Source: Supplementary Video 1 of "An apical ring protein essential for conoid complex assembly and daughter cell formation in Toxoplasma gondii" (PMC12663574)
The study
The authors study proteins of the conoid complex of the parasite Toxoplasma gondii. One is CGP, a large protein found in an earlier screen and needed to start gliding motility.

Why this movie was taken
To follow CGP in live tachyzoites at several stages of the lytic cycle. Parasites carry CGP-Halo labelled with Janelia 646 dye (yellow) and IMC1-SYFP2, a marker of the inner membrane complex (magenta); no gene is deleted. Three widefield panels, left to right: Replication (inside human foreskin fibroblasts, one image every 30 min); Gliding (freshly egressed parasites on serum-coated glass, brightfield in grey plus CGP, 0.5 frames per second); Egress and invasion (parasites in fibroblasts, egress induced with 2 µM calcium ionophore A23187, 0.5 frames per second). An arrowhead added by the authors marks an event in the last panel. Each panel has its own clock; the left is in minutes, the units of the others are not printed. The panels may loop or restart independently. Scale bars 5 µm.

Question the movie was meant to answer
Where is CGP in the parasite during replication, gliding, egress and invasion, and does its distribution change?

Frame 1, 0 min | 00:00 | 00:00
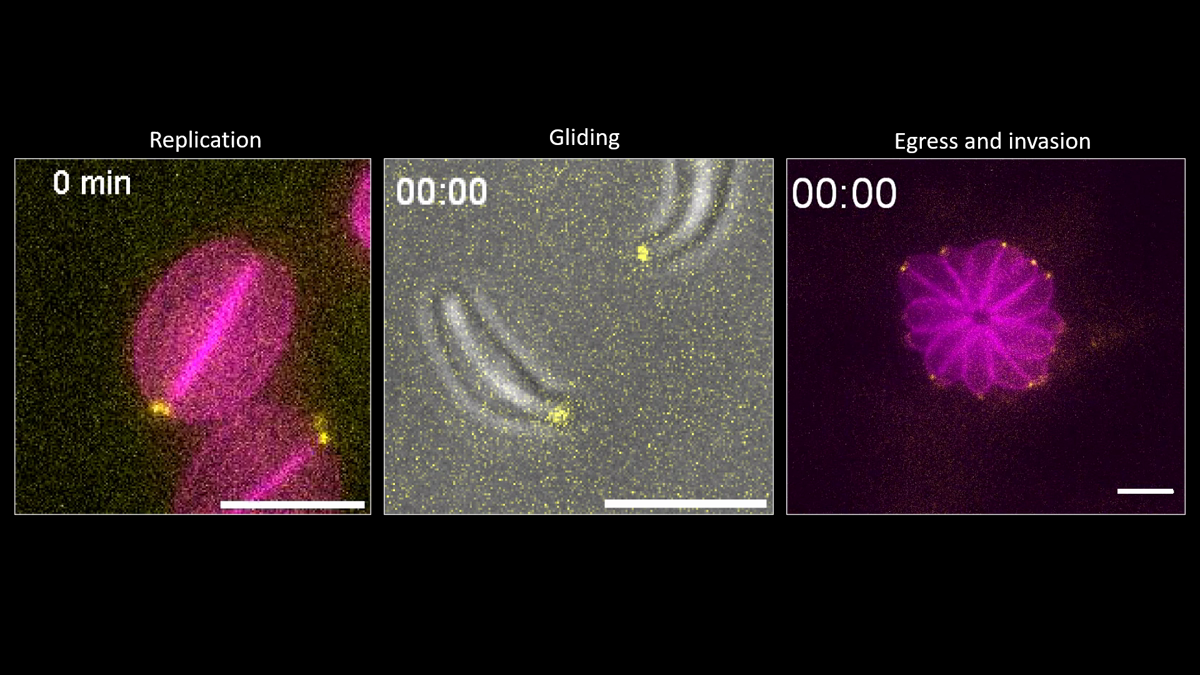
Toxoplasma tachyzoites are polarised cells. The conoid, a tubulin-based cone at the apical tip, sits where micronemes and rhoptries secrete, and in current models it also feeds actin filaments, nucleated there by formin 1, into the space between the plasma membrane and the inner membrane complex (IMC), where myosin A drives them rearward. The parasite uses this machinery to glide, leave its host cell and invade another. Inside a vacuole it instead divides by building two daughters within the mother, each with its own conoid and IMC. The movie asks whether CGP, needed to start gliding, stays at the apex through all these states or relocates when motility switches on.

At the start, CGP is already concentrated at one pole of each parasite where it can be resolved. The replicating vacuoles appear to hold paired parasites, their abutting IMCs giving the bright IMC1 midline, with CGP at one end; no daughter buds are evident, so they are probably between rounds of budding. The two extracellular crescents each carry CGP at one tip. The intact rosette, not yet egressing, points its CGP-marked apices outward, while the basal ends converge on the centre, probably around a residual body. So CGP's apical placement does not depend on active motility.

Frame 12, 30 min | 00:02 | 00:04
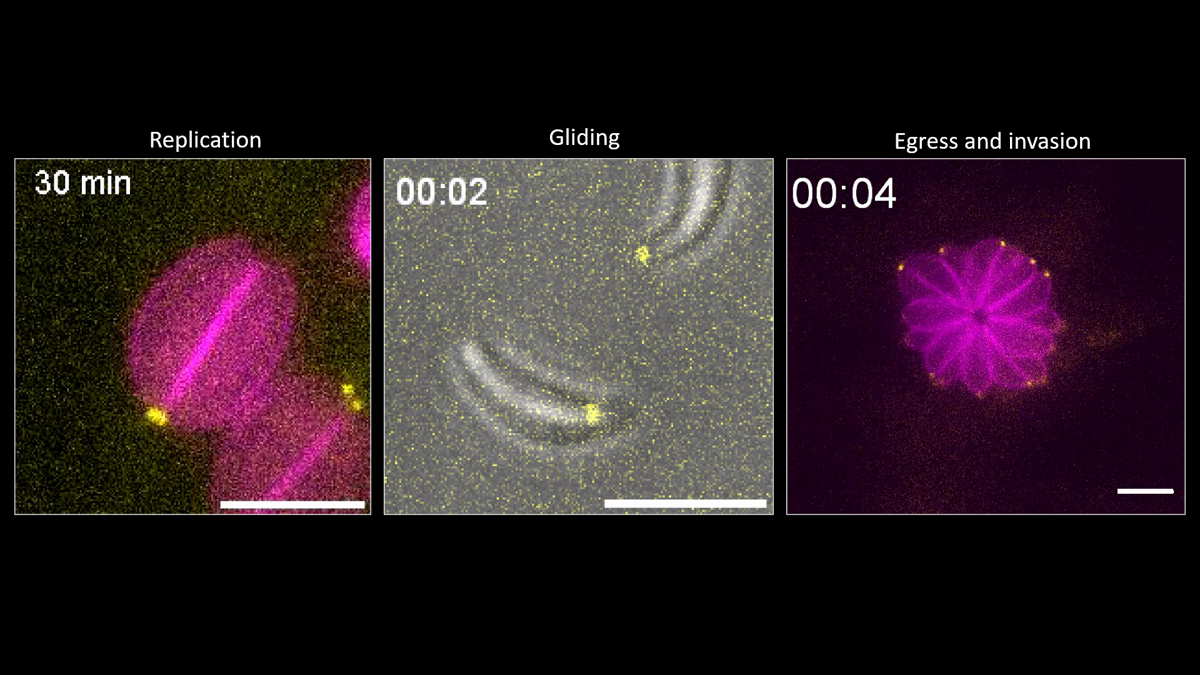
One extracellular tachyzoite has started to move apex-first. Between two successive images its CGP-marked tip advances about 1 µm and its rear swings round behind it, turning the crescent toward its concave side. This fits the onset of circular gliding, probably driven by myosin A pulling actin-coupled adhesins rearward, though a single step cannot exclude pivoting. CGP stays as one apical spot, with no visible spread along the body. Its slight offset behind the visible front could reflect sequential imaging of the two channels. The neighbouring parasite has not moved, yet its CGP is also apical, so this location alone does not distinguish a moving cell from a resting one.

Over 30 min, the lower replicating vacuole shifts and its CGP resolves into two spots beside the IMC1 midline, supporting the earlier reading of paired parasites with adjacent apices. Daughter buds would carry new IMC1 scaffolds inside each mother, and none are evident. The rosette remains intact, with CGP still at its outward-facing apices.

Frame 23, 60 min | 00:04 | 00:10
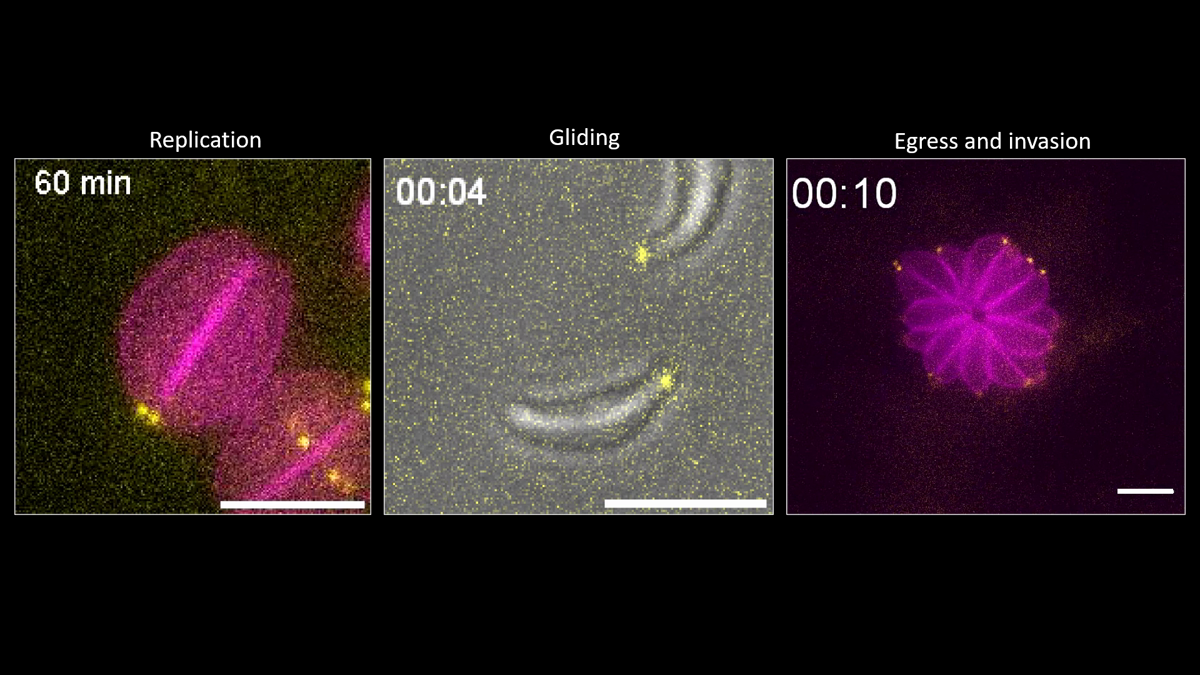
In the lower replicating vacuole, the parasites have probably begun building daughters. A new CGP focus has appeared inside the body on each side of the IMC1 midline, while the mothers' apical spots persist. Endodyogeny assembles two daughter conoids per mother, so each internal focus may be an unresolved pair. No clear IMC1 buds accompany them, suggesting CGP joins the new apical complex early, ahead of a visible IMC1 scaffold. The adjacent vacuole shows only its apical CGP, now resolved as two spots, so the vacuoles are out of step.

The moving tachyzoite is now truly gliding: its tip and rear both advance roughly 2.5 µm in 2 s along a curved path, which argues against simple pivoting. CGP leads as a compact spot at the tip, and the neighbour stays put.

In the rosette, one peripheral parasite's CGP edges outward by about half a micron and resolves into two spots, perhaps neighbouring apices shifting as calcium rises. Egress itself has not begun.

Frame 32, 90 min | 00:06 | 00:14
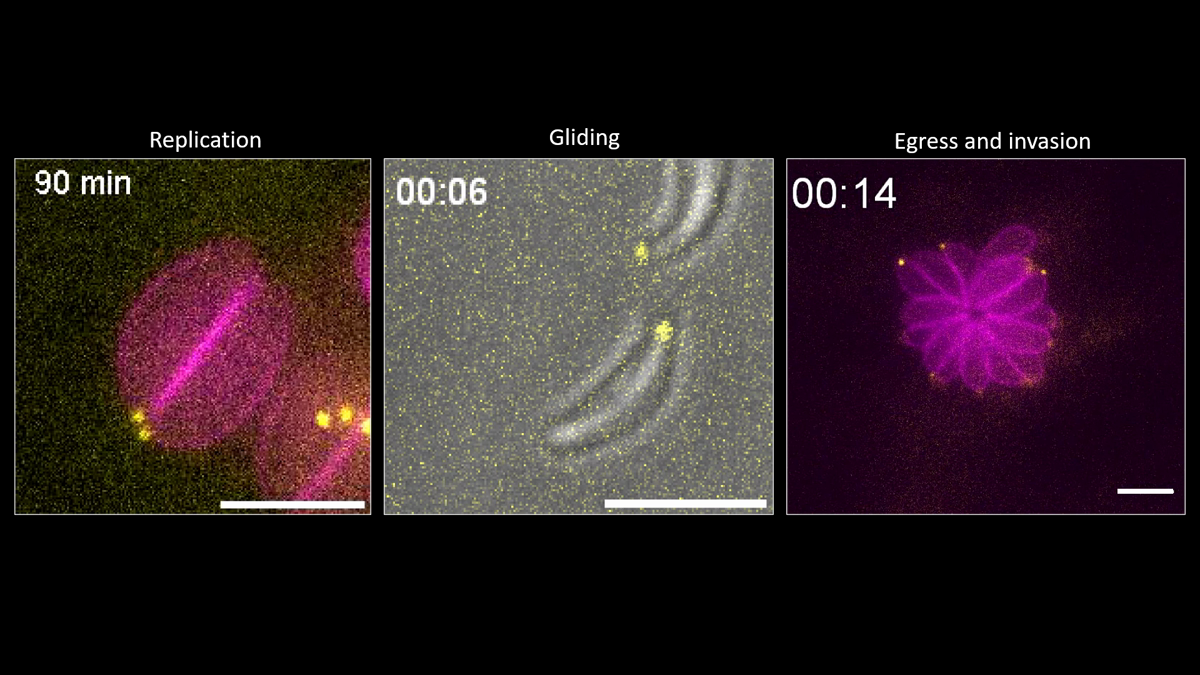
In the lower replicating vacuole, endodyogeny has probably advanced: one mother now holds two bright CGP foci about 0.8 µm apart, as expected of two daughter conoids. This supports the earlier suspicion of an unresolved pair, although movement through focus could also have revealed them. No IMC1 bud is yet distinct around either focus, and the counterpart across the midline is no longer visible. The adjacent parasites keep only apical CGP, so they still lag.

The gliding tachyzoite continues its arc, tip and rear each advancing about 1.6 µm in 2 s while the body turns toward its concave side. CGP remains a compact leading spot.

In the rosette, a single parasite begins to move before the rest at 00:12, probably as calcium activates its motor and microneme secretion. Its CGP-tipped apex shifts about 2.4 µm in 2 s, then its body pushes further out, opening a gap beside its neighbour. By 00:14 its CGP has disappeared, and the spot of the parasite next to it has blurred in the same step, so tilt or movement out of focus is the likeliest cause; other neighbours keep compact spots.

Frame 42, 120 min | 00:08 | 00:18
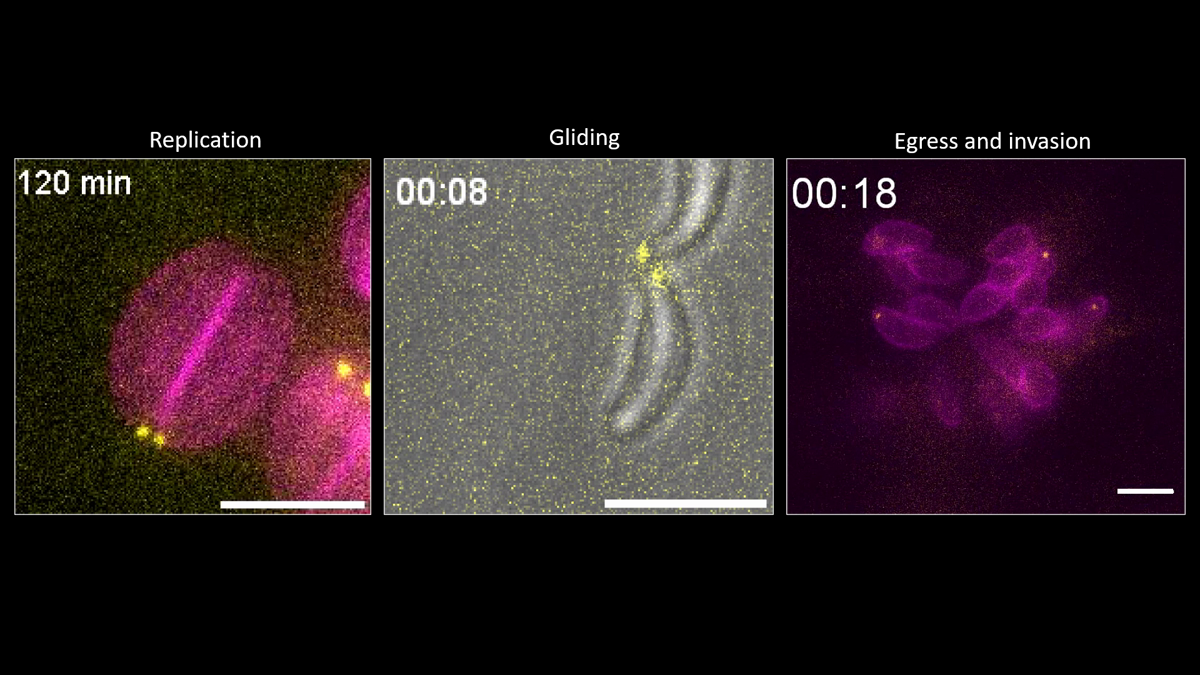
The rosette breaks up as the parasites leave together, beginning about 4 s after the first one moved. At 00:16 another peripheral parasite has extended outward and several of its siblings have splayed apart at their apical ends, while the basal ends still meet at the centre; 2 s later the basal ends have separated and bodies point in many directions, several out of focus. Ionophore-driven calcium probably triggers microneme release, including the perforin PLP1, and motility together, but neither vacuole nor host membrane is labelled, so their rupture is inferred. Where apices remain in focus, CGP is still a compact spot at the outward tip; missing spots probably reflect tilt rather than loss.

The gliding tachyzoite keeps arcing, tip and rear each advancing about 2 µm, which brings its CGP-marked apex beside that of the still stationary neighbour.

In the left vacuole, both mothers keep apical CGP and no internal foci. The lower vacuole shifts and shows only two foci. Its IMC1 signal is brighter, perhaps from daughter scaffolds, but no bud is resolved, so endodyogeny there remains probable.

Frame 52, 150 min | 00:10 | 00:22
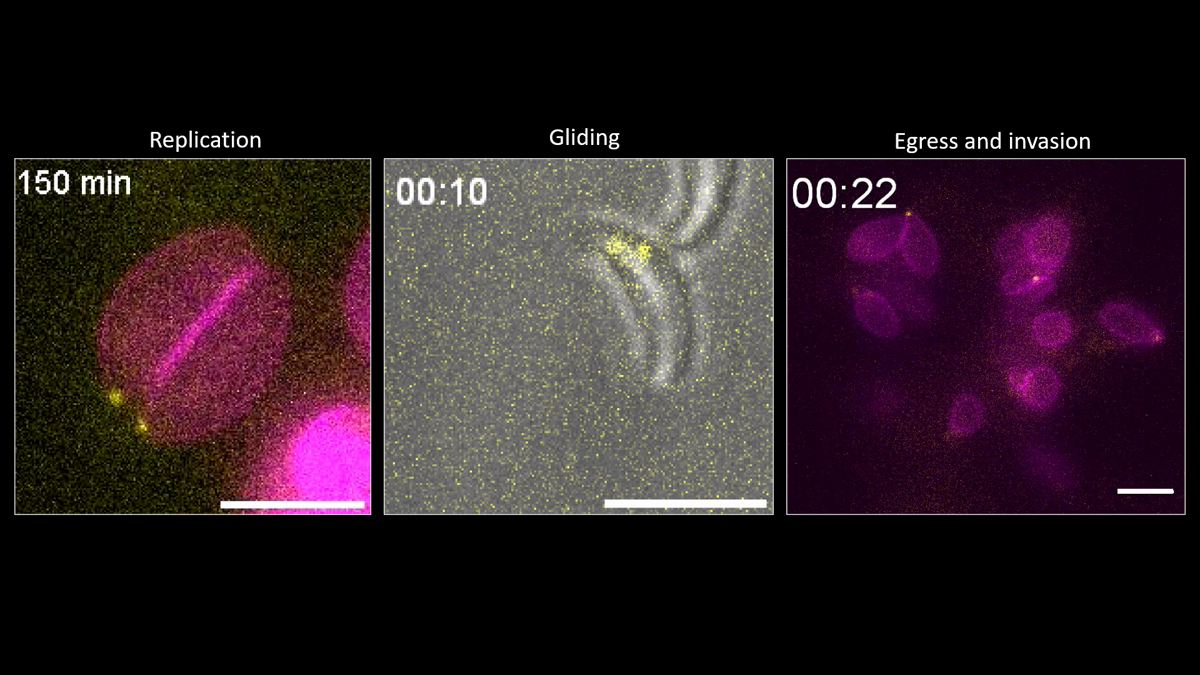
Egress moves into dispersal: within 4 s the tachyzoites lose their shared rosette and spread apart as separate cells, so their motors now carry them individually. The furthest one advances its CGP-marked tip outward by about 6 µm, if it is the same parasite, fast enough for active motility rather than drift. CGP stays compact at the tips in focus, including a foremost tip where two bodies meet. Several parasites have turned, appearing rounder, and most of these show no CGP spot. No entry into a new host cell is evident yet.

The gliding tachyzoite passes its neighbour's apex and keeps turning toward its concave side, tip and rear advancing between 1.5 and 2 µm. CGP still leads, without spreading rearward.

In the left vacuole, both mothers retain apical CGP, but their spots separate from about 0.7 to 1.4 µm, probably as the parasites reposition. The lower vacuole's IMC1 signal more than doubles, saturating the display so that no outlines can be read, and no CGP is visible there. New daughter scaffold could contribute, but so could overlapping or tilted parasites, so endodyogeny there remains unconfirmed.

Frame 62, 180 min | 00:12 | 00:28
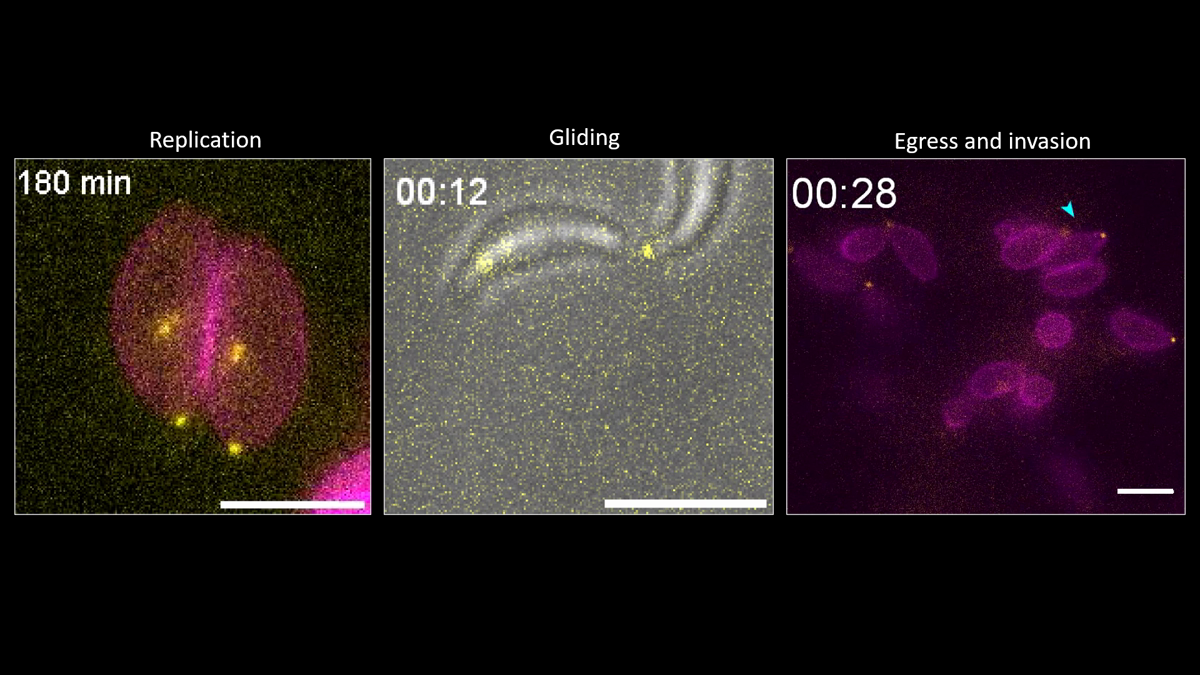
Both mothers in the left vacuole have probably begun endodyogeny, in step. Each gains an internal CGP focus about 3.3 µm behind its persisting apical spot. The broad, uneven foci could each be two unresolved daughter conoids, probably assembling near the duplicated centrosomes. No IMC1 bud is distinct, which strengthens the idea that CGP marks daughters before a visible IMC1 scaffold, and suggests that mothers retain their CGP while new apical complexes acquire it.

The glider speeds up, advancing roughly 4 µm in 2 s while turning toward its concave side. Its CGP still leads, and the bodies' separation clearly leaves the neighbour's spot at its own stationary apex.

In the last panel, the authors' arrowhead follows a parasite whose CGP-tipped apex advances about 1 µm, then half that, emerging beyond its neighbours. This is probably early invasion, but the host membrane is unlabelled and overlapping bodies obscure any moving-junction constriction. The isolated outer parasite slows almost to a stop, yet its CGP remains apical.

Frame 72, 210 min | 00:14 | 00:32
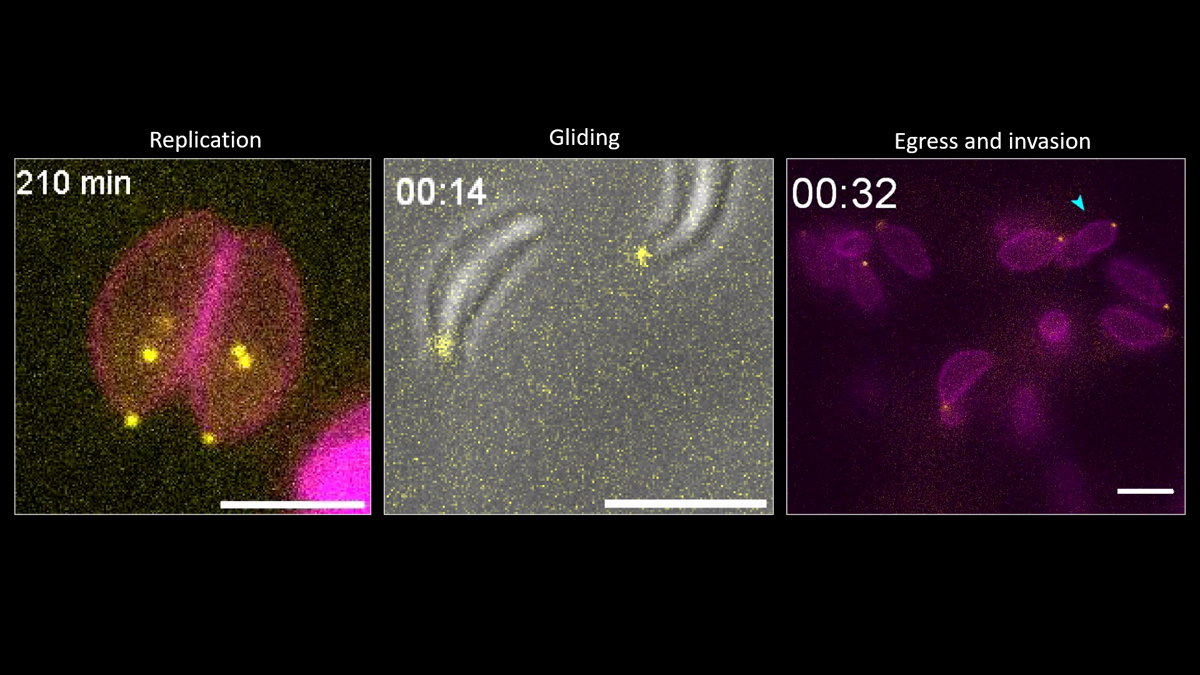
Endodyogeny in the left vacuole is now well supported: each mother has gained two internal CGP foci while keeping her own apical spot. The right mother's pair lies about 0.4 µm apart; the left mother's is wider, one focus bright and one faint, probably at different depths. Foci have sharpened and brightened to rival the apical spots, suggesting that CGP accumulates as daughter apical complexes assemble, although better focus could contribute. IMC1 still outlines only the mothers.

The glider continues its arc, tip and rear each advancing nearly 3 µm, with CGP leading.

The arrowhead-marked parasite is probably invading. Its apex edges forward about 1.4 µm in 4 s, and a waist now divides its body into a slim front lobe and a rear lobe. The waist lies about 2.7 µm behind the CGP-marked apex and 2 s later about 3.5 µm, yet it stays nearly in place as the front lobe lengthens beyond it. That is what a body squeezing through a junction held by the host cell should show; tachyzoites are known to narrow this way midway through entry (PMC6893294). The neighbour overlaps its rear and the host membrane is unlabelled, so entry remains an inference. CGP stays compact at the apex throughout. A parasite formerly beneath it appears to dart about 5 µm in 2 s, then slows, as expected of free motility, and its tip then shows CGP.

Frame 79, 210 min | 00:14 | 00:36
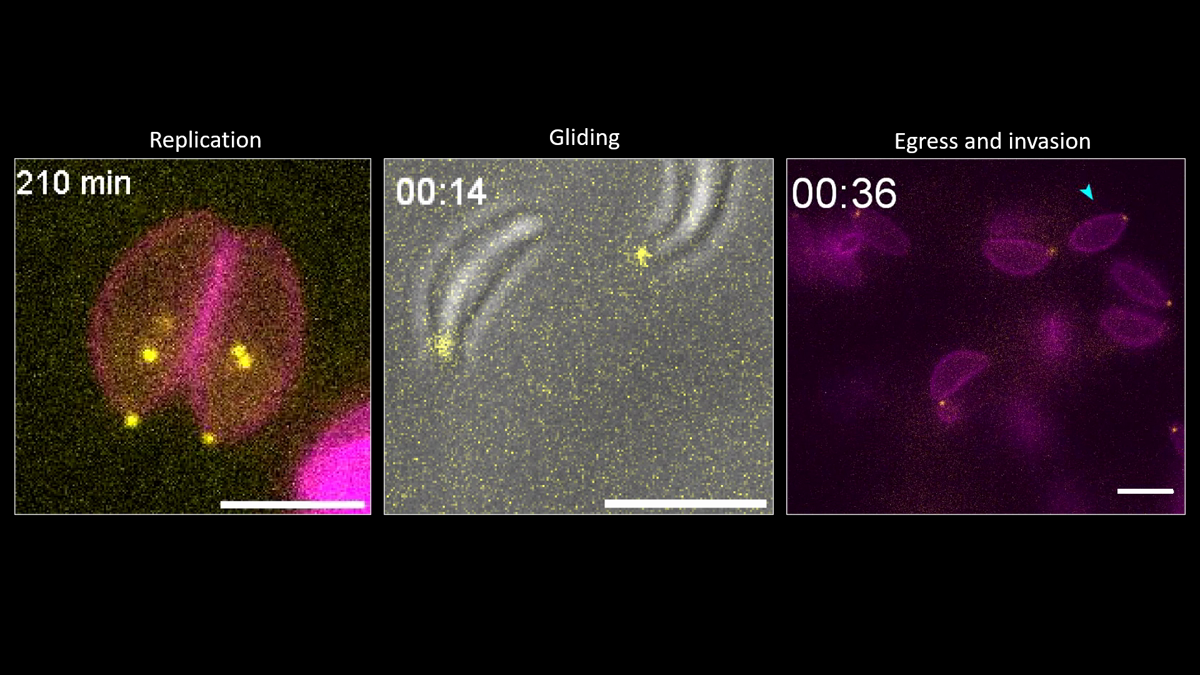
The arrowhead-marked parasite is probably completing invasion. At first a small rear lobe still trails a waist that now lies about 4.7 µm behind the CGP-marked apex; 2 s later waist and lobe are gone and the body is a smooth oval about 5.9 µm long. Over the preceding 4 s the waist had moved steadily toward the rear, while its place in the field barely changed and the apex advanced only about 0.7 µm per 2 s. This is the pattern expected of a moving junction, with myosin A probably drawing the last of the body through. A second parasite lying beneath would be unlikely to shrink in step as the front lobe grew. The neighbour, whose CGP-marked apex had met the rear lobe, backs away about 1 µm, widening the gap. Without a labelled host membrane, entry remains an inference. CGP stays a compact spot at the leading tip throughout, so penetration brings no visible redistribution.

Another parasite moves apex-first, slowly and then about 1.9 µm in 2 s, and a newcomer enters the field with its CGP-marked tip leading.

The replication and gliding clocks have not advanced, so those cells add nothing new.

